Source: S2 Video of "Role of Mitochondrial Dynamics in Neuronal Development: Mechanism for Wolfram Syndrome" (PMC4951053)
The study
The authors silence or delete Wfs1, a gene for an endoplasmic reticulum membrane protein mutated in Wolfram syndrome, in cultured rodent neurons, and test what this does to mitochondria, calcium and neuronal growth.

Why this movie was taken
It is the control (scrambled shRNA) for a matching movie of a Wfs1 shRNA neuron. The cells are most likely primary rat cortical neurons. The marker is not named in the caption; from the methods and the colours it is most likely mito-Kikume Green-Red, a mitochondrial matrix protein that is green until 405-nm laser light converts it to red in selected mitochondria. A green and a red mitochondrion that mix contents become yellow. Single panel, confocal. The paper's similar recordings took one image every 10 s for 10 min; the roughly 61 distinct frames fit this, but it is not stated for this file. No clock or scale bar is visible in the two frames seen. The direction of the cell body is not marked.

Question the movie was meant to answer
How do mitochondria move along the processes of a control neuron?

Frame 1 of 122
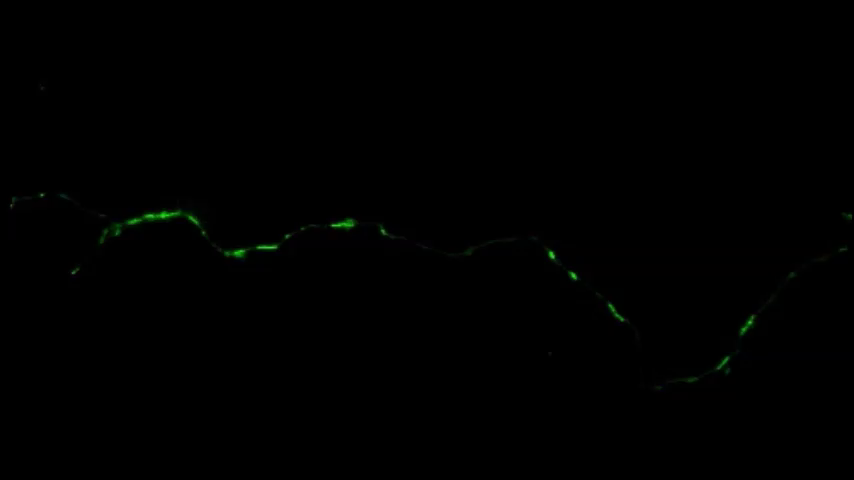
This control neuron has spread its mitochondria along one long, thin process, probably an axon, as separate short rods with long, nearly empty stretches between them. The marker, most likely mito-Kikume, sits in the mitochondrial matrix, so each bright rod is one organelle or several packed too closely to resolve. They are densest where the process appears to fork (or where another neurite crosses), forming an almost continuous chain; elsewhere single rods lie aligned with the process, as expected of organelles confined in a narrow tube. The faint thread joining them may be very thin mitochondria or marker that was not imported.

From other work, kinesin-1 carries axonal mitochondria outward along microtubules and dynein carries them back, both through Miro and TRAK adaptors. Most axonal mitochondria are parked at any moment, often held by syntaphilin, and rising calcium halts moving ones, placing ATP supply and calcium buffering where demand is high. That link is why losing WFS1, an ER protein affecting calcium, might disturb traffic; this scrambled-shRNA cell gives the baseline.

No photoconverted mitochondria are evident, so fusion cannot be judged here. One frame also cannot separate moving from parked organelles, and with the soma unmarked, outward and inward runs will be indistinguishable.

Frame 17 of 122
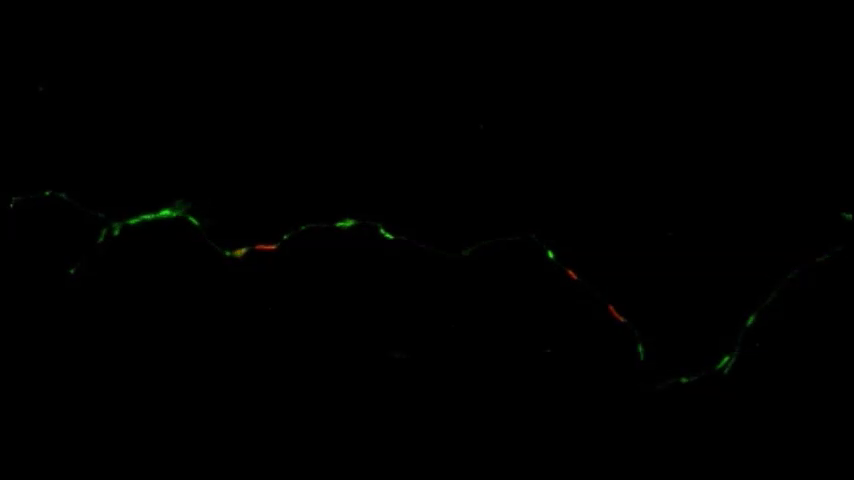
The neuron keeps most of its mitochondria parked while several travel. Four rods or small clusters lose most of their green signal and gain red right after the opening image, as expected if a 405-nm pulse photoconverted the Kikume in their matrix; frame 1 was therefore the pre-conversion state, and fusion can now be followed. All four have barely moved since, so they are probably anchored, perhaps by syntaphilin.

An unconverted mitochondrion appears to leave the group on the far arm of the deep bend and reach the opposite corner. It pauses there over several images, then resumes toward the nearest converted rod, as if its motor team had briefly stalled, perhaps at a local calcium rise or a microtubule end. Another leaves the middle cluster in the opposite direction and draws level with the small rod beside it. A tiny one creeps from the dense chain toward the converted cluster.

That cluster drifts from orange to yellow over about two minutes, its red falling as its green rises, while the long red rod beside it stays constant, so bleaching is not the cause. The tiny arrival may add the last step. Slow matrix exchange within the cluster, or its members shifting over one another, could explain the rest.

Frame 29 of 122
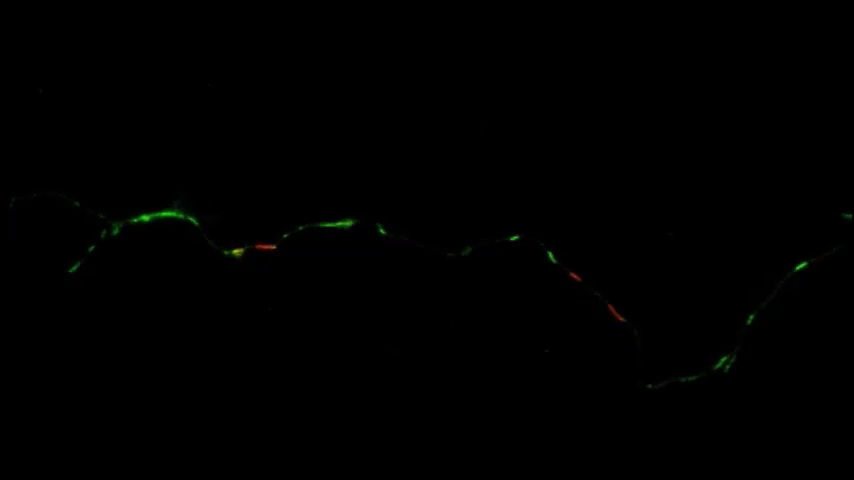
The neuron is moving mitochondria in both directions along this process while most stay parked. The traveller from the deep bend passes both converted rods and the parked unconverted rod, crosses the middle stretch and reaches the cluster beyond. Each converted rod turns yellow or partly green only as the traveller reaches it, then returns to red. This fits overlap in the narrow tube better than lasting matrix mixing, though a brief exchange too small to see remains possible. It also shows that overlap alone can produce the yellow seen earlier.

A second mitochondrion leaves the middle pair in the opposite direction, slowing at a dim parked rod before continuing. The two most likely pass each other on the middle stretch, although the image spacing leaves their identities slightly uncertain. A third enters at the far end, heading the same way as the first. If this is an axon, with its uniformly oriented microtubules, opposing runs imply that both kinesin and dynein are at work. Parked organelles evidently do not block the track.

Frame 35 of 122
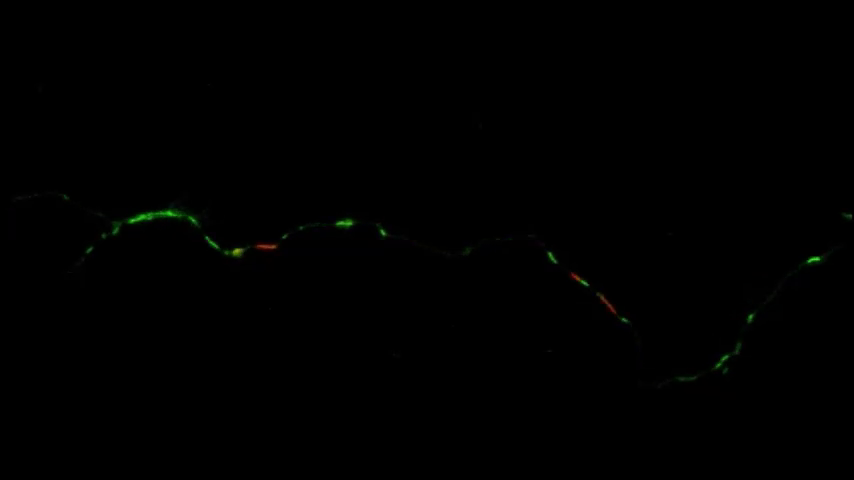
The neuron keeps traffic flowing both ways past its parked mitochondria. The long-distance traveller, or one that took its place, leaves the cluster it had reached, which becomes compact again. It runs to the next converted rod, passes it and then the yellow cluster, and emerges beyond as a separate rod near the dense chain. The converted rod stays red, and the cluster turns greener only during the passage, again favouring overlap over lasting matrix mixing. Its earlier yellow remains unexplained.

The opposing mitochondrion slips past the parked rod and then the upper converted rod, which briefly turns yellow and then separates into red and green.

Another mitochondrion comes up from the deep bend and stops beside the lower converted rod for the remaining images, probably through motor stalling or tethering. That converted rod then shifts a short way toward its red neighbour, so its anchoring may be loose. Whether the newcomer pushed it or its own motors pulled it is unclear.

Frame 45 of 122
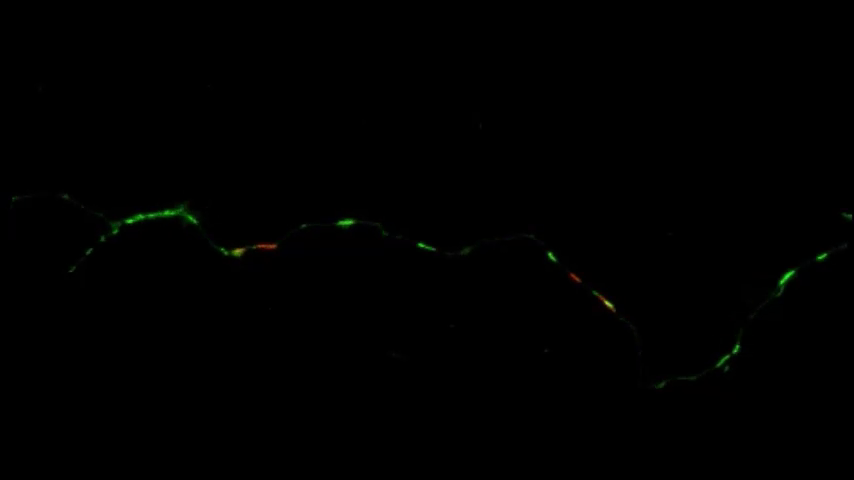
The neuron is now releasing mitochondria that had been parked, so parking here is reversible, as expected if anchoring gives way or motors re-engage. The small rod beside the middle cluster stays put for most of the interval, then runs toward the next dip. It leaves with nearly twice its earlier signal, so it probably has company: a small organelle may have come from the dense chain, since the long red rod turns yellow for one image and the middle cluster brightens in the next.

On the far arm, the rod parked there since the start moves down, meeting a dim mitochondrion that is going up; they overlap and separate, most likely passing. Higher up, two mitochondria replace one. Their combined signal far exceeds what was there, so division alone cannot explain them and another must have entered from beyond the view.

The long-distance traveller rejoins the dense chain. Soon afterward a rod of similar brightness, probably the same one, leaves along the upper branch and exits quickly.

The newcomer beside the lower converted rod most likely slides past it, because a small unconverted body of the same brightness soon rests at the rod's other end. The opposing mitochondrion pauses there, then slides over the rod, leaving it yellow in part; overlap and fusion remain unresolved.

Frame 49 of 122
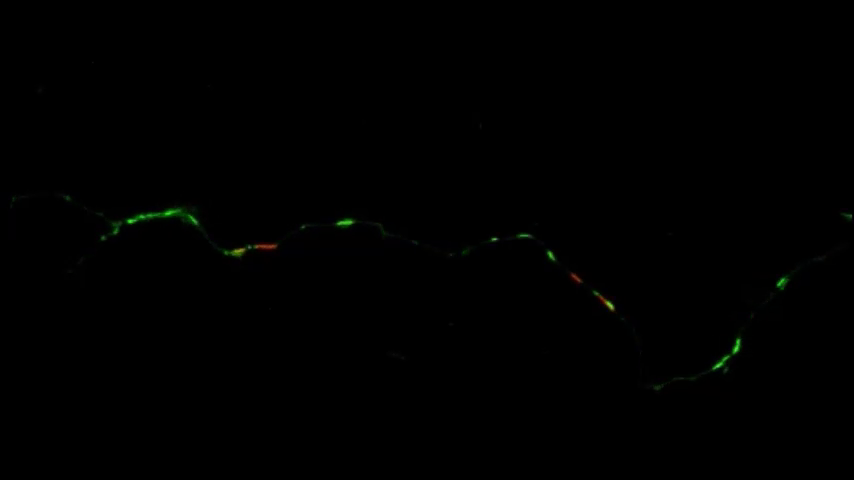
The neuron is moving mitochondria toward each other from two parts of the process, again in separate runs. The rod released beside the middle cluster runs through the dip, over the dim parked organelle there, and up the next rise. Two smaller rods then occupy that rise while a dim one stays in the dip. Together the two carry about the signal of the runner, and the larger is close to the rod that had been parked beside the cluster. Two closely packed organelles separating is therefore likelier than division, though the image spacing cannot exclude it.

On the far arm, the bright mitochondrion most likely continues down into the corner group, where one member now looks longer and brighter, through close packing or fusion. The smaller one follows and stops partway, leaving the higher parking site empty, so that parking also ended. Their identities could still be swapped.

The opposing mitochondrion stays beside the lower converted rod, green and red still distinguishable, which favours overlap over complete matrix mixing. Two outer rods on the lower branch disappear, having either moved on or left the focal plane.

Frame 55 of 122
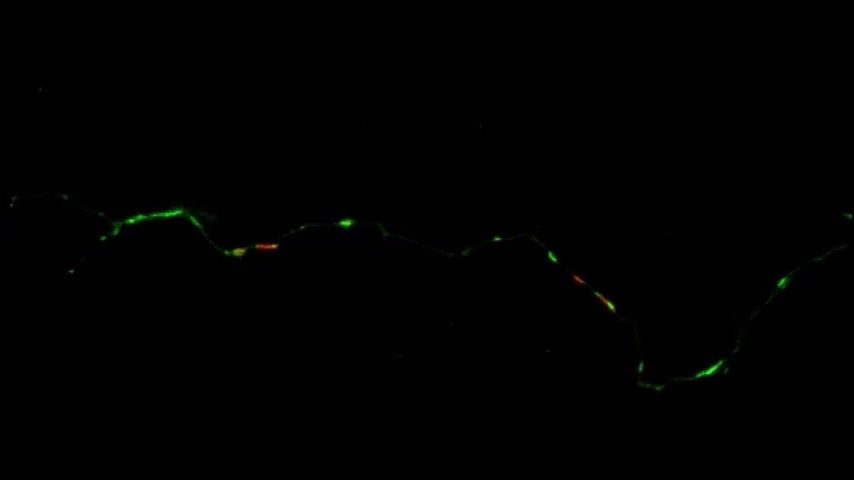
The neuron sends a mitochondrion out of the corner group as another arrives. The bright rod slides down into the group while a shorter one separates ahead of it, crosses the floor of the deep bend, then climbs toward the converted rods, covering more ground in the last step. The arrival may have passed through, or a resident may have been released. Either way, at least one organelle leaves, so the earlier elongation was probably partly close packing, though fusion followed by division remains possible.

Of the two small rods on the middle rise, one stays while the other reaches the parked rod at the top of the slope, briefly lengthening it, and is then no longer separate. It may have run on to the lower converted rod, whose green end brightens slightly.

Farther along, a small unconverted mitochondrion seems to slide over a converted rod that remains mostly red, again resembling passage without extensive matrix mixing. A spot reappears on the lower branch, through movement or refocusing.

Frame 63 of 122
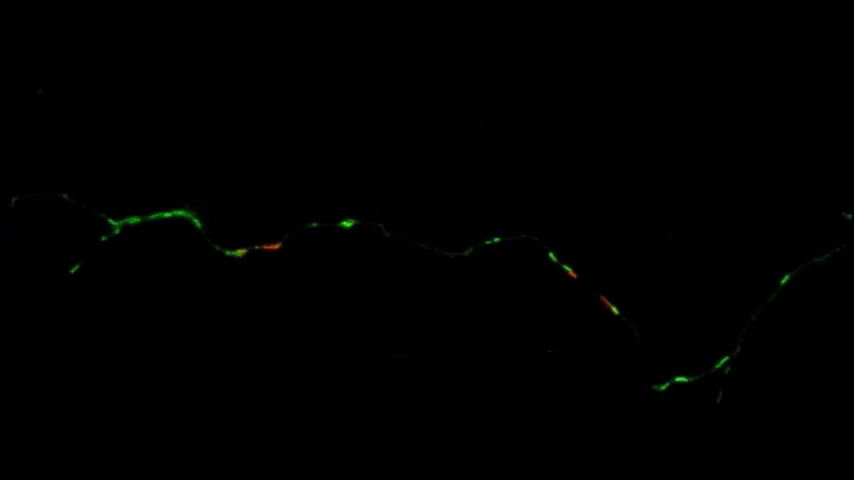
The neuron keeps exchanging mitochondria past its photoconverted residents. The organelle climbing from the deep bend reaches the lower converted rod, crosses it, emerges on the far side as a separate green rod, and then lies partly over the upper converted rod. The lower rod keeps its red body and green end throughout, so the passage again left no detectable matrix mixing; the green end probably belongs to a stalled neighbour lying alongside.

Just ahead of it, the small mitochondrion resting at the lower rod's far end leaves, ending its stop. The upper converted rod turns orange for one image, and small green bodies of similar brightness then appear on the crest and, one image later, beside the resident of the middle rise. The simplest reading is that the small mitochondrion, probably the earlier newcomer from the deep bend, resumes its original direction after a pause of more than a minute.

At the corner, the long bright body shortens while a bright rod appears on the bend floor. This supports close packing, though division is still possible.

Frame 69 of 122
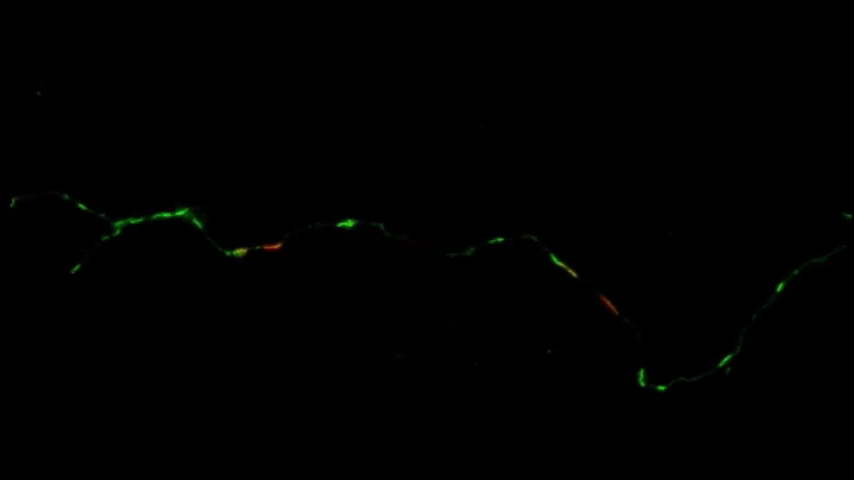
The neuron appears to fuse two mitochondria. The unconverted organelle that climbed from the deep bend lies end to end with the upper converted rod, the two still distinct. In the next image both change together: the converted rod loses red and gains green, while its partner gains red and loses green. Mere overlap would add signals and leave the converted rod's red in place, so matrix mixing is much the better explanation; the partner's far end already touches the parked rod on the slope.

The neuron also frees the mitochondrion stalled beside the lower converted rod, probably the same opposing organelle noted earlier. It slides off the rod's end and runs down to the corner of the deep bend. The converted rod is left as red as before, so its green end was a separate neighbour, and more than two minutes of contact produced no visible mixing. Contact alone is evidently not enough for fusion.

On the bend floor, a bright unconverted rod travels the other way, and the mitochondrion at the corner now looks longer and brighter, most likely because the two have met.

Another mitochondrion leaves the dense chain along the upper branch and soon slows nearly to a halt, while the long red rod beside the yellow cluster stays parked.

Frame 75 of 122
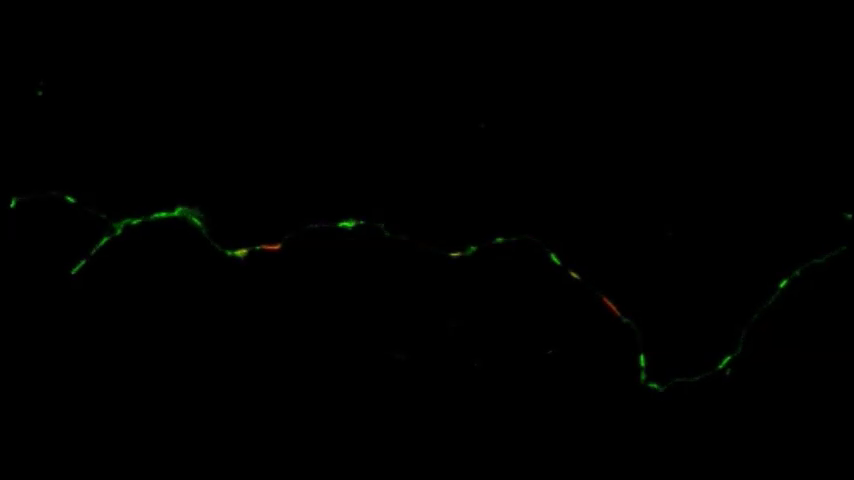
The neuron divides the fused mitochondrion and sends half of it away. A yellowish organelle separates from the upper converted rod, resting first against the parked rod on the slope, and a clear gap opens. It then runs on beside the small resident of the middle rise and, by the last image, lies alone in the dip beyond. The part that stays behind is now stable and yellow, with nothing over it, and the two hold converted and unconverted Kikume in nearly the same proportion and in nearly equal amounts. Joined for roughly half a minute, the pair thus shared their matrices almost completely before parting. In other cells such brief fusion followed by fission is called kiss-and-run and lets passing mitochondria exchange components [PMC8216566]. The traveller keeps the direction of the unconverted partner, so fusion interrupted its run without ending it.

The lower converted rod stays red and parked. On the upper branch, a bright rod approaches the fork and then appears farther out, by reversal or exchange of identity. Mitochondria extend from the fork into the lower branch. At the deep bend, a rod begins climbing from the corner group, so that stop was also temporary.

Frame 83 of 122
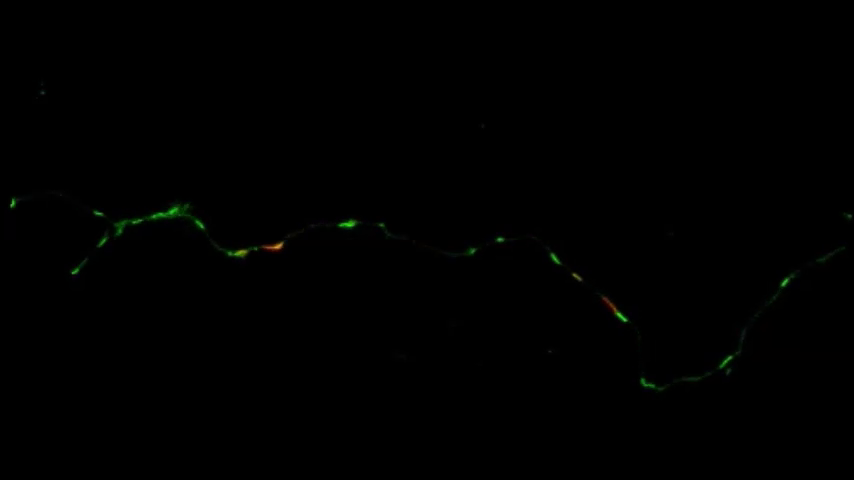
The neuron now transports the daughter mitochondrion that carries both forms of Kikume. It climbs out of the dip, reaches the small rod beside the middle cluster, passes that cluster, and stays yellow on open process beyond. On open stretches it keeps nearly the same proportion of converted to unconverted marker as its sister, the upper converted rod, which itself does not revert. Two separate organelles would have to travel together to mimic this, so one mixed matrix is much likelier. The neuron is thus carrying matrix protein from a parked mitochondrion to distant parts of the process. By the last image the traveller has probably reached the long red rod, whose near end turns yellow-orange; this may be only overlap.

The mitochondrion climbing from the deep bend runs quickly to the lower converted rod, then stops against its near end, the two staying distinct. Below it, a smaller organelle appears and slips back to the corner; its origin is unclear. On the upper branch, a rod moves in toward the fork and slows, perhaps the earlier one, reversed.

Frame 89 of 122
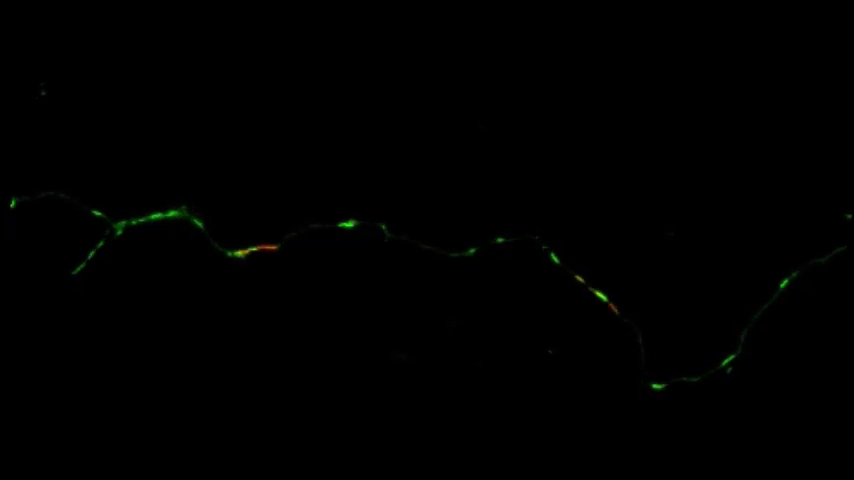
The neuron restarts the mitochondrion that had stopped against the lower converted rod, so the contact was a pause rather than a tether. The organelle holds for one more image, slides over the converted rod, which shows red at both ends, then lies mostly beyond it. The rod left behind is still red but looks shorter, and the traveller has a yellowish stretch. Their ends probably still overlap, although transfer of a converted fragment is possible; the red rod's length once they separate should decide.

The upper converted rod stays yellow with no neighbour over it, further strengthening the case that it fused earlier.

The small mixed mitochondrion probably slides along the long red rod: that rod's near end returns to red while yellow signal appears at its far end, beside the yellow cluster. This favours passage over fusion there.

At the deep bend, the corner mitochondrion edges round onto the floor, while the one near the fork stays stopped.

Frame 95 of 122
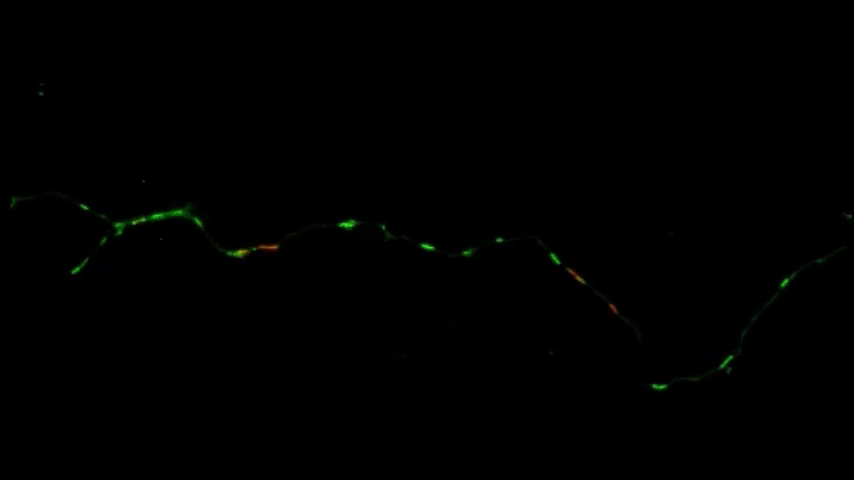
The neuron appears to divide a parked mitochondrion and ship part of it onward. As the green traveller leaves, the lower converted rod stays at about half its former red signal, while a new red piece of similar strength settles against the far end of the upper converted rod. The total converted signal barely changes. The simplest reading is that a fragment split from the lower rod and moved alongside the traveller, whether pulled by it or by its own motors; two converted organelles packed end to end from the start could also have come apart. The traveller itself emerges green, so its earlier yellowish stretch was probably overlap with this fragment. The piece remains red beside its yellow neighbour, showing that end-to-end contact does not quickly mix their matrices.

The traveller reaches the parked rod on the slope, then runs rapidly past the residents on the middle rise and in the dip, leaving them behind.

The small mixed mitochondrion most likely leaves the yellow cluster and enters the dense chain, still yellowish. The rod near the fork, which had come inward and stopped, turns back outward along the upper branch, as if the opposing motors had taken over.

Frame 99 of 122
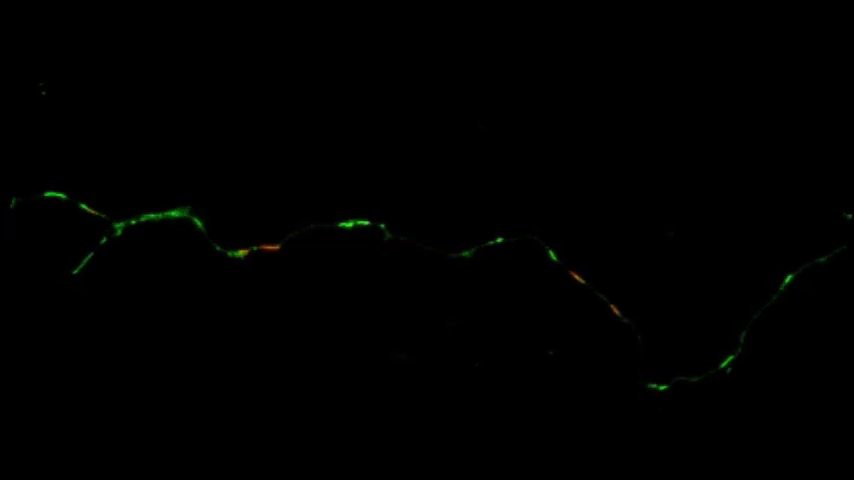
The neuron carries the small mixed mitochondrion through its densest mitochondrial chain and into the upper branch, so even crowded residents leave a usable track. It emerges near the fork and moves outward behind a green rod. In the open it still holds converted and unconverted Kikume in nearly equal measure, close to its value before the chain, so it crossed without visible fusion to the unconverted residents. A longer, brighter rod then appears farther out on that branch; it is too bright to be the rod that was there, so it has probably arrived from beyond the view.

The green traveller climbs rapidly past the small rod and comes to lie against the middle cluster, still recognisable as a separate body; whether it pauses there is not yet clear.

The red piece and its yellow neighbour become one shorter, mostly orange body. Sliding together or fusion could explain this, as could the piece moving away. At the bend, the corner body resolves into two, favouring close packing, though division remains possible.

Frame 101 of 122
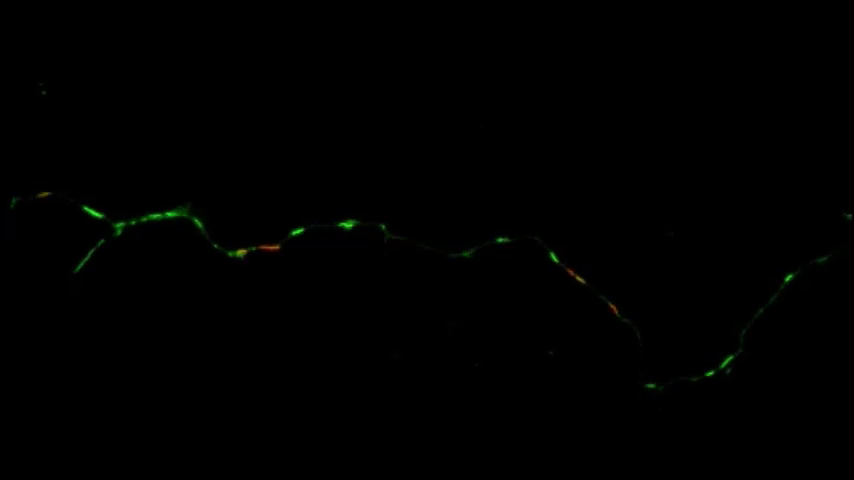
The neuron runs two mitochondria past each other on the upper branch, confirming that its two-way traffic extends beyond the fork. The small mixed organelle now lies far out, while the long bright rod that was ahead of it has most likely travelled in toward the fork; it is also brighter than before, by about the signal of the green rod that had been running just ahead of the mixed one, so the two probably overlap there. Now alone, the mixed mitochondrion still carries about equal converted and unconverted Kikume. Some four and a half minutes of image time seem too long for two separate organelles to have stayed together by chance from its fission, let alone through the chain, so it is best read as one mixed matrix.

The green traveller did not stop at the middle cluster: it is already beyond, nearing the long red rod, and the cluster is compact again.

The upper converted body again shows a red part beside a yellow one, so the two had probably slid together without complete fusion. At the deep bend, one of the two corner bodies has probably left across the floor toward the far arm, favouring two separate organelles, though release from the far-arm group is possible.

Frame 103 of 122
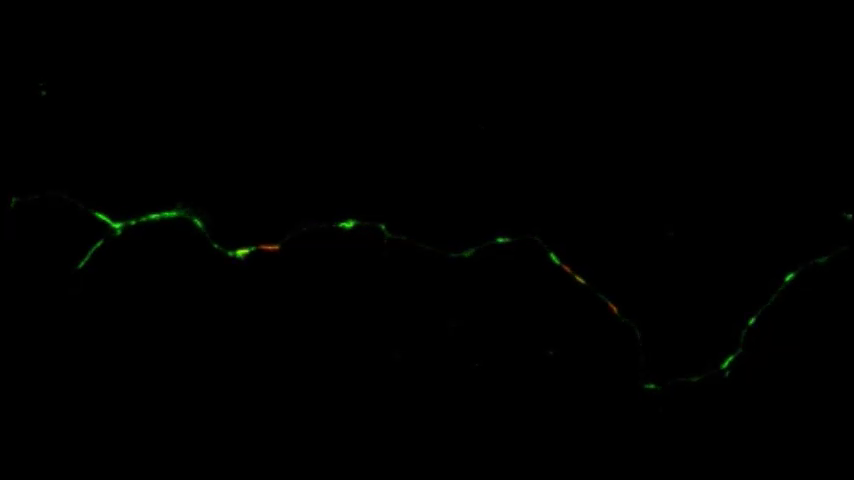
The neuron carries the green traveller past the long red rod without a stop. It vanishes from the slope where it lay, and the yellow cluster beyond brightens and turns much greener, so the two most likely now overlap. The red rod keeps its colour and place, so this rapid passage again left no visible matrix mixing.

On the upper branch, the long incoming mitochondrion reaches the fork and its leading end meets the residents there, whether to stop or pass through is not yet clear. The small mixed mitochondrion is gone from farther out, probably having run on beyond the view or out of focus.

On the far arm, the organelle that left the corner seems to pass the group at the foot of the slope and climb well above it, although release of a group member would look similar.

The red piece and its yellow neighbour stand further apart, supporting contact without complete fusion.

